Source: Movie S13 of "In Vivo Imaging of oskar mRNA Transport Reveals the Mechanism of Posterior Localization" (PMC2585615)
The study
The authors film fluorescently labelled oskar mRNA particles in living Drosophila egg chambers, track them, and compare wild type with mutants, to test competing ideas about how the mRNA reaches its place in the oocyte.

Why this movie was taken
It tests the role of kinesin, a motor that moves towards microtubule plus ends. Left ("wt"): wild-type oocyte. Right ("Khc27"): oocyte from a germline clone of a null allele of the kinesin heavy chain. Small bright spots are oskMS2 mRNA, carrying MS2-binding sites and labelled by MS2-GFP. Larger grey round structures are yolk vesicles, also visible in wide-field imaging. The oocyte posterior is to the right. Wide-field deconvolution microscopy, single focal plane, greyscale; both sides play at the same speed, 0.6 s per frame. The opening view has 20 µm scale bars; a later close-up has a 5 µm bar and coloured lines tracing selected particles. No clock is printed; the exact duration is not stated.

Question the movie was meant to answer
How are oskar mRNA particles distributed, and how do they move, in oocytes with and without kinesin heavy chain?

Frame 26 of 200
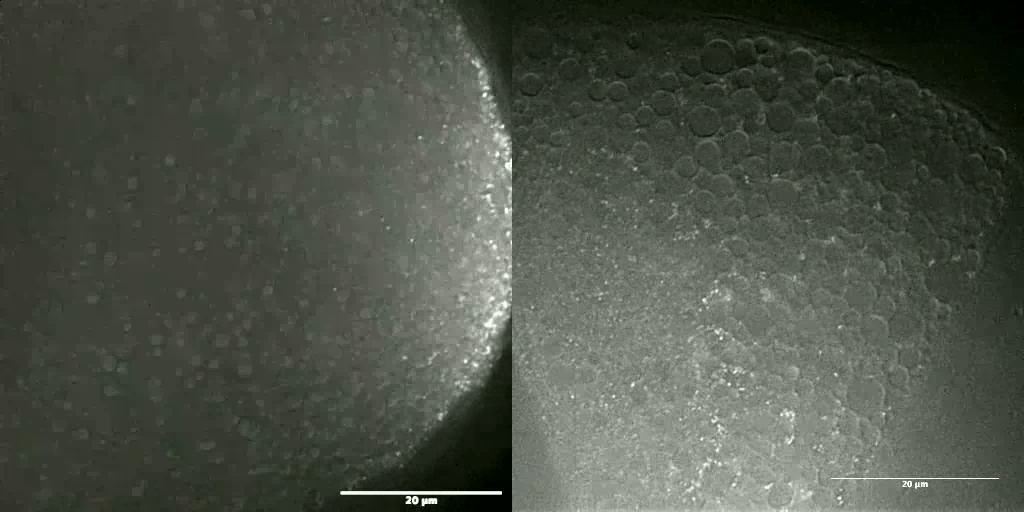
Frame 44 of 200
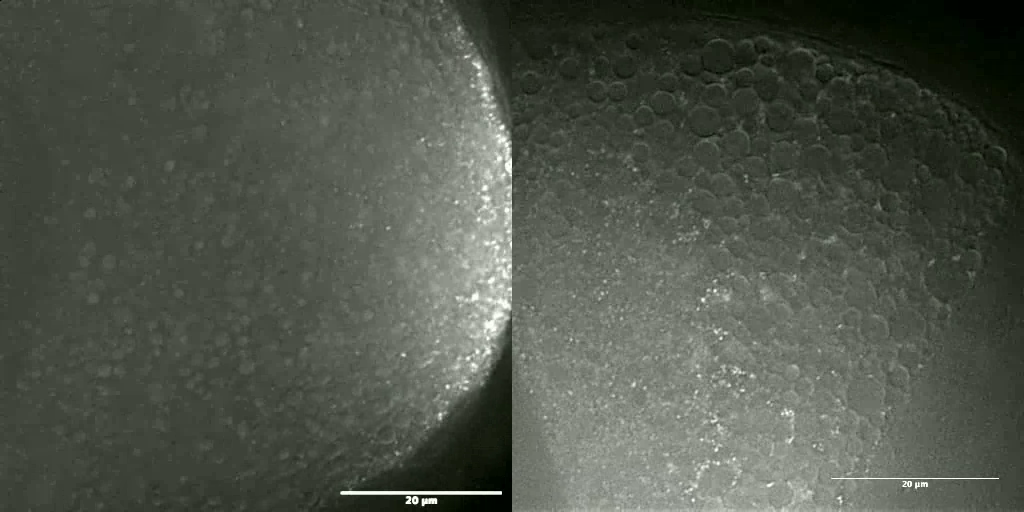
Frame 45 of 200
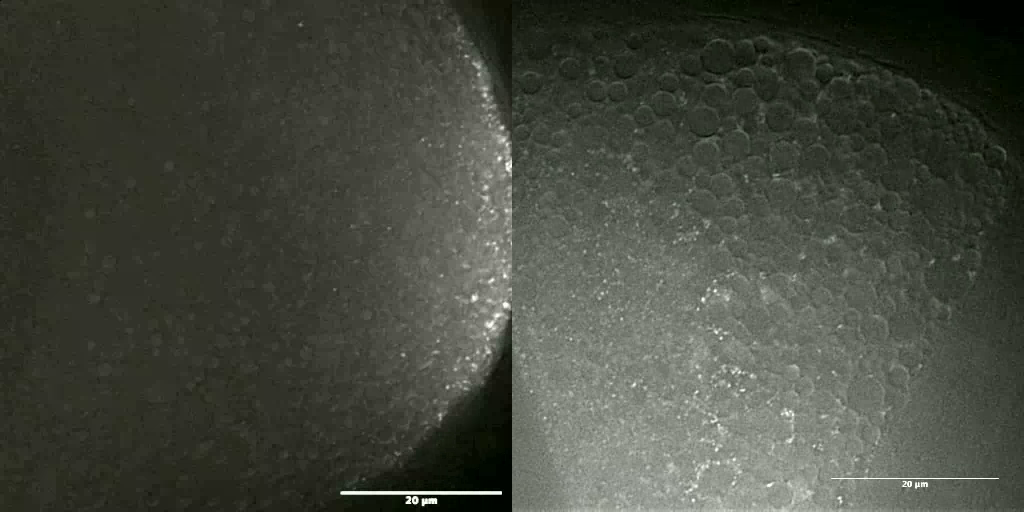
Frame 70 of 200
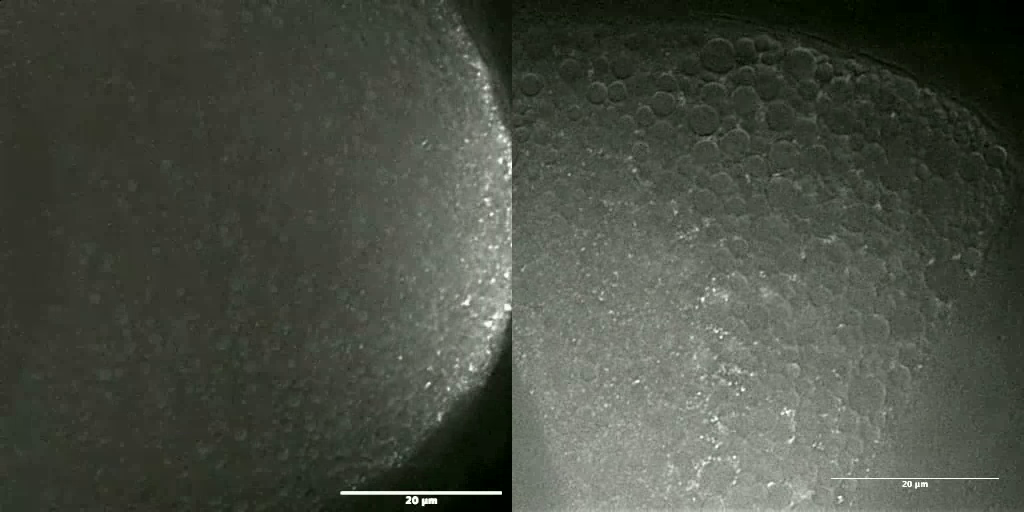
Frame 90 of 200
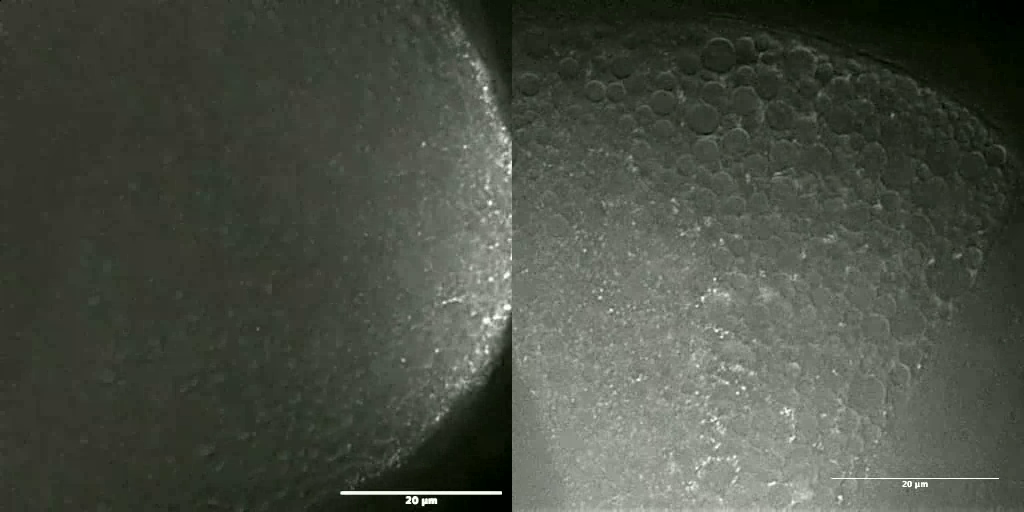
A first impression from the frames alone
One site at the posterior pool extends mRNA inward, compacts, then extends again along nearly the same line. The frames show a row of MS2-GFP spots reaching inward (clear at frame 44). It gathers into one compact bright spot that lasts tens of frames (45 to 80), then becomes a narrow inward line again at almost the same place (86 to 90). The adjacent cortical spot stays put. Return to the same line suggests a persistent structure, such as a microtubule bundle ending at the cortex, on which mRNA is repeatedly pulled and regathered (inference). The pool is usually treated as a capture site, so repeated outward traffic at one cortical spot is not explained by the background. Local flow, or a fibre moving through the focal plane, could look alike.

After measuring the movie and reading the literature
Bright oskar mRNA spots near posterior creep inward
In one wild-type fly oocyte, a bright clump of oskar mRNA beside the posterior store moved inward by about 5 µm in stop-and-go steps and came to look like several spots on one nearly straight path; this was seen once, and what moved it was not tested.

A posterior crescent of oskar mRNA is usually drawn as a sink. In one wild-type oocyte, a bright cluster beside its lower end moves the other way. The count is one event, and the one independent crescent I measured gave no second case (0 of 1). The cause is untested: there is no microtubule label, no motor test on this event and no unscaled stack.

The first reader saw a line, a compact spot and a line again, and inferred regathering at one site. The shapes are real; the return is not. A short line at frames 31-37 resolves into an inner bright spot and an outer spot that stays. The inner spot creeps inward about 1.2 µm by frame 80. Then a spot runs ahead at about 0.5 µm/s, and the body becomes a second line, 1.4-1.9 µm further in than the first line's inner end. Movie S3 is the same recording, 30 frames longer, and there the spots keep going inward, with pauses and a few reversals of about 2 px. The positions fit one nearly straight path, though they were picked within a narrow band.

Neighbouring regions shift by at most 1.35 px per interval up to frame 90, so bulk flow does not explain it. But another spot near the cortex also crept 12 px inward, and later frames were not checked. Splitting is unproven. A faint spot already stood where the leading piece later appeared, early positions are not monotonic, spots dim abruptly after frame 102, and display scaling defeats a brightness test. An origin inside the anchored pool is also unproven.

Transport along a microtubule is the likeliest cause (about 0.6), by inference from the paper's tracks. Four of five measured steps are slower than the published mean of 0.47 µm/s, which counts against it. The colchicine comparison, 4 of 132 against 0 of 113 long tracks, is not significant and concerns what looks like another oocyte.

The source paper already reports anterior-directed tracks (43%), movement near the posterior and shared tracks. PMC7112953 describes kinesin removing oskar/Staufen from the cortex against myosin-V. What is left is a single example of a bright cluster leaving as several spots, which I did not find described. Figures 3 and 4 of the source paper were not opened, so that gap is provisional. This is an ordinary movement in an unusual-looking form, worth a low score.

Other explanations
1. Repeated extension and regathering at one fixed site (first reader), about 0.03: second line is 1.4-1.9 µm further in and movement continues inward.
2. Separate, closely spaced particles on the same path, about 0.45 as the alternative to splitting: favoured by the outer spot present from f24, and the faint spot at x 456-461 before the second line.
3. Local flow or drift, about 0.1: regional shifts are at most 1.35 px to f90, but a spot near (493,279) also moved inward 12 px, and f91-120 was not checked.
4. A fibre or tubule, or particles passing through the focal plane, about 0.2: the early positions and the dimming after f102 fit focus change; successive displacement of discrete spots fits less well.
5. A vesicle edge guiding the path, about 0.07: a faint ring borders the first line; its region does not move with the spot.
6. Dynein instead of kinesin: not testable here.
Rivals 2 and 5 can hold together with transport, so these do not sum to one.

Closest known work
Nearest: PMC2585615 (source; opened). Same: anterior runs near the posterior and shared tracks, counted. Left as new: one bright object leaving stepwise as several spots.
PMC7112953 (passages opened). Same: kinesin-1 removes oskar/Staufen from cortex along microtubules against myosin-V. Differs: the removal it describes is anterior and lateral; it says myosin-V wins at the posterior.
PMC13692671 (preprint; passages opened). Same: cortical binding and unbinding. Differs: population rates and a model.
PMC5643094 (passages opened). 40% of microtubules grow anteriorly; no such event in the passages read.
PMC10484445 (passages opened). Late granules are agglomerates of smaller oskar RNPs; different stage.
PMC3823658 (abstract opening only). Dynein associates with oskar RNPs.

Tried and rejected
Fixed-site extension and regathering: rejected. Whole-region drift: not found to f90. Signal conservation: inconclusive. Independent repeat: none in S6 untreated. Automatic tracks over 8 px: S3 13 of 128, of which at least 3 are fragments of this event, so up to 10 are other movements; S6 untreated 4 of 132; S6 colchicine 0 of 113. These are not matched: S6 has a finer pixel scale, fewer true frames (a jump at f60/61, after which frames look like temporal overlays), and the single inward S6 track over 6 px spans that jump. The bright inner cluster after colchicine looks still by eye; it was not tracked alone. The Khc27 side was not measured. Literature search for RNP splitting on microtubules: no direct match in titles and openings.

